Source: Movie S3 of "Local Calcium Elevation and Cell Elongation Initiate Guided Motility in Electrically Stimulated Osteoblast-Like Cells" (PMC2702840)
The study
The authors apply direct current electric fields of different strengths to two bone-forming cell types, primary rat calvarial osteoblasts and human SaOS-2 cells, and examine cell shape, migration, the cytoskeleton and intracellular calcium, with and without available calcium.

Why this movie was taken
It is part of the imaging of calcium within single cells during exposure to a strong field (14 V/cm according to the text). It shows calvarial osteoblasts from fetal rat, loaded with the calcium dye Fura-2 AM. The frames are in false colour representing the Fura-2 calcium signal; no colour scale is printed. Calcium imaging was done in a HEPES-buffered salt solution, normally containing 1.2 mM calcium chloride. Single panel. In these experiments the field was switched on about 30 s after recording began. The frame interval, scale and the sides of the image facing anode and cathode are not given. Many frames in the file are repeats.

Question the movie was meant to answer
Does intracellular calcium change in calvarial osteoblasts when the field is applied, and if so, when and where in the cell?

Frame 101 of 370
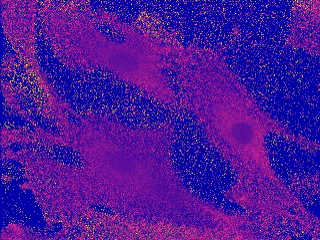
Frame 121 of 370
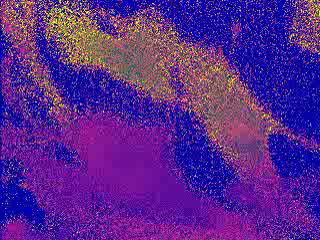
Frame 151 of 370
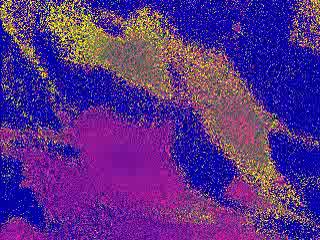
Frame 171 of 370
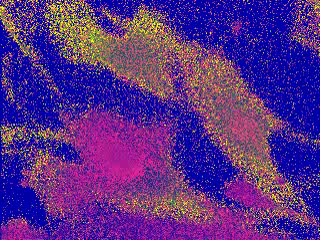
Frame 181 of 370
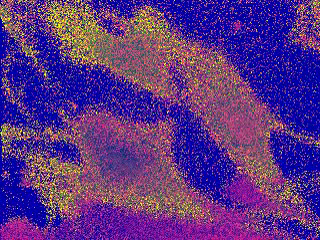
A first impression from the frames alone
The stagger between cells recurs: each of the three waits about the same time before its second calcium rise. Seen: the upper and right-hand cells first rise strongly at about 101-121 and again at about 281-301. The lower cell jumps at about 171-181 and rises again by 361. Each onset-to-onset interval is about 17-19 recorded images (about ten file frames each), so the lower cell lags the others by a similar amount both times. Inference: a common second trigger, such as a change in the field or lamp, should have re-aligned the cells. A kept lag suggests each cell restarts a similar internal recovery clock when it first fires, for example store refilling, channel recovery from inactivation or IP3-receptor recovery. The earlier notes call the second rises out of phase but do not report the similar intervals. Three cells with one interval each could match by chance.

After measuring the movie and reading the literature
Three neighbouring bone cells re-fire after similar waits
In a strong electric field, parts of three of about eight visible bone-forming cells had a second calcium rise about 17-18 images (roughly 50-54 s) after their first, but the other cells showed shorter waits or no clear re-rise, so a shared waiting time is not established.

The tests that would settle this cannot be run here: several cycles per cell, unstimulated controls, and blocking of calcium stores or entry. One that could be run, applying the same rule to every visible cell, went against a common wait: only 3 of about 8 cells show the 17-18 image interval.

When a strong steady field is switched on, these rat osteoblasts do not respond together. The upper and right cells rise within one or two images of field-on, the large lower cell about six images later. The claim was that this stagger returns at the second rise.

For parts of those three cells it does. The file holds 37 distinct images. Green value follows the published Fura ratio of the right-hand nucleus almost perfectly at a one-image offset, giving a calcium scale and about 3 s per image. Median intervals were 16.7 images in the upper cell's left lamella, 17.9 in the right cell and 18.1 in the lower cell. The lower cell trailed the right by about six images both times.

Much counts against a general rule. Other cells gave 9-12.5 images where a re-rise was detected at all, though those detections are noisy or edge-cropped. The upper nucleus and body never re-rise. The lower cell re-rises only at the left and nucleus, in the final two images, while the parts that fired first do not. Within cells, later first firing does not predict later second firing in the upper or lower cell; in the right cell the relation is significant but shallow. A match as close as lower to right would arise by chance 8-21% of the time, before allowing for selection.

The reader's inference also fails: the field itself was a common trigger and did not align the cells, so a kept lag cannot exclude a second one. Better evidence is that field-on gives a near-synchronous jump, including the bottom strip, absent at the second rises, while the lower cell is still falling and drift is smooth. No switching is described for calcium imaging.

The best reading is ordinary repetitive spiking with each cell at its own phase; the similar waits may be coincidence. This is inferred, and no mechanism is tested.

The paper's text discusses the first rise. Fig 5B stops as the right cell's second rise begins; Fig 4A shows unanalysed repeated peaks; Fig 7 reuses the Fig 5B trace. Cell-specific calcium rhythms and spike refractory periods are known. The SaOS-2 movie is too short to test repetition.

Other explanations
1. Chance match plus selection and the movie's end (about 30% as the whole account; it may also explain the matching intervals within the best explanation). The lower cell's second rise falls in the last two images, so longer waits could not be seen. If it were uniform over the remaining window, a match within 0.5 image of the right cell has probability 0.08-0.21, before allowing for 3 cells picked from 8.
2. A second common trigger (about 7%). Field-on was itself common and still gave staggered onsets, so a kept lag alone cannot exclude this, contrary to the reader. Against: no second synchronous jump, smooth drift, and no switching described for calcium imaging.
3. Cell-to-cell relay along one route (about 10%). For: the first lower-cell rise starts at its lower-right tip about when the right cell's tail fires. Against: the second starts at the left.
4. Display, decode or movement artefact (about 3%). Against: Fig 5B independently shows the start of the right cell's second rise, and the lower-cell rise is local over two images.

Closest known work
Nearest: PMC4999807 (passages read): mesenchymal stem cells with asynchronous spontaneous calcium oscillations, regular within the cell shown, period 82 +/- 96 s, range 26-514 s; one pulse gives a synchronous peak. Same: repeated spikes, unshared phase, comparable periods. Differs: pulses, stem cells, wide spread between cells.
PMC5397732 (passages read): after a moderate pulse cells return to their own cell-dependent frequency. Differs: no steady field.
PMC10754692 (passages read): calcium spikes followed by an absolute refractory period, in a model fitted to HEK cells. Differs: receptor stimulation.
PMC6920109 (keyword passages only): human osteoblasts in DC fields; no interval data in those passages.
PMC2702840 (source, opened): first rises in text, second rise unremarked in Fig 5B.
PMC4899304 (osteocyte oscillations): could not be opened.
Left as new: only the similar first-to-second interval in parts of three osteoblasts in a steady field.

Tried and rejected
Codec or brightness jumps as the cause: the image-32 common-mode bump was discounted and the three intervals stand. Whole-cell second rises: rejected, they are partial. An early onset map gave false second rises at image 22 from decode noise and was replaced by a sustained-rise test. A clock at each point: not supported. One interval for all cells: not supported, 3 of 8. Second field step: no synchronous jump found by a measure that does see field-on. The reader's argument that a common trigger must re-align cells: rejected on logic. Intervals from Fig 4A: resolution too low. A check failed with a code error and was rerun as a check.

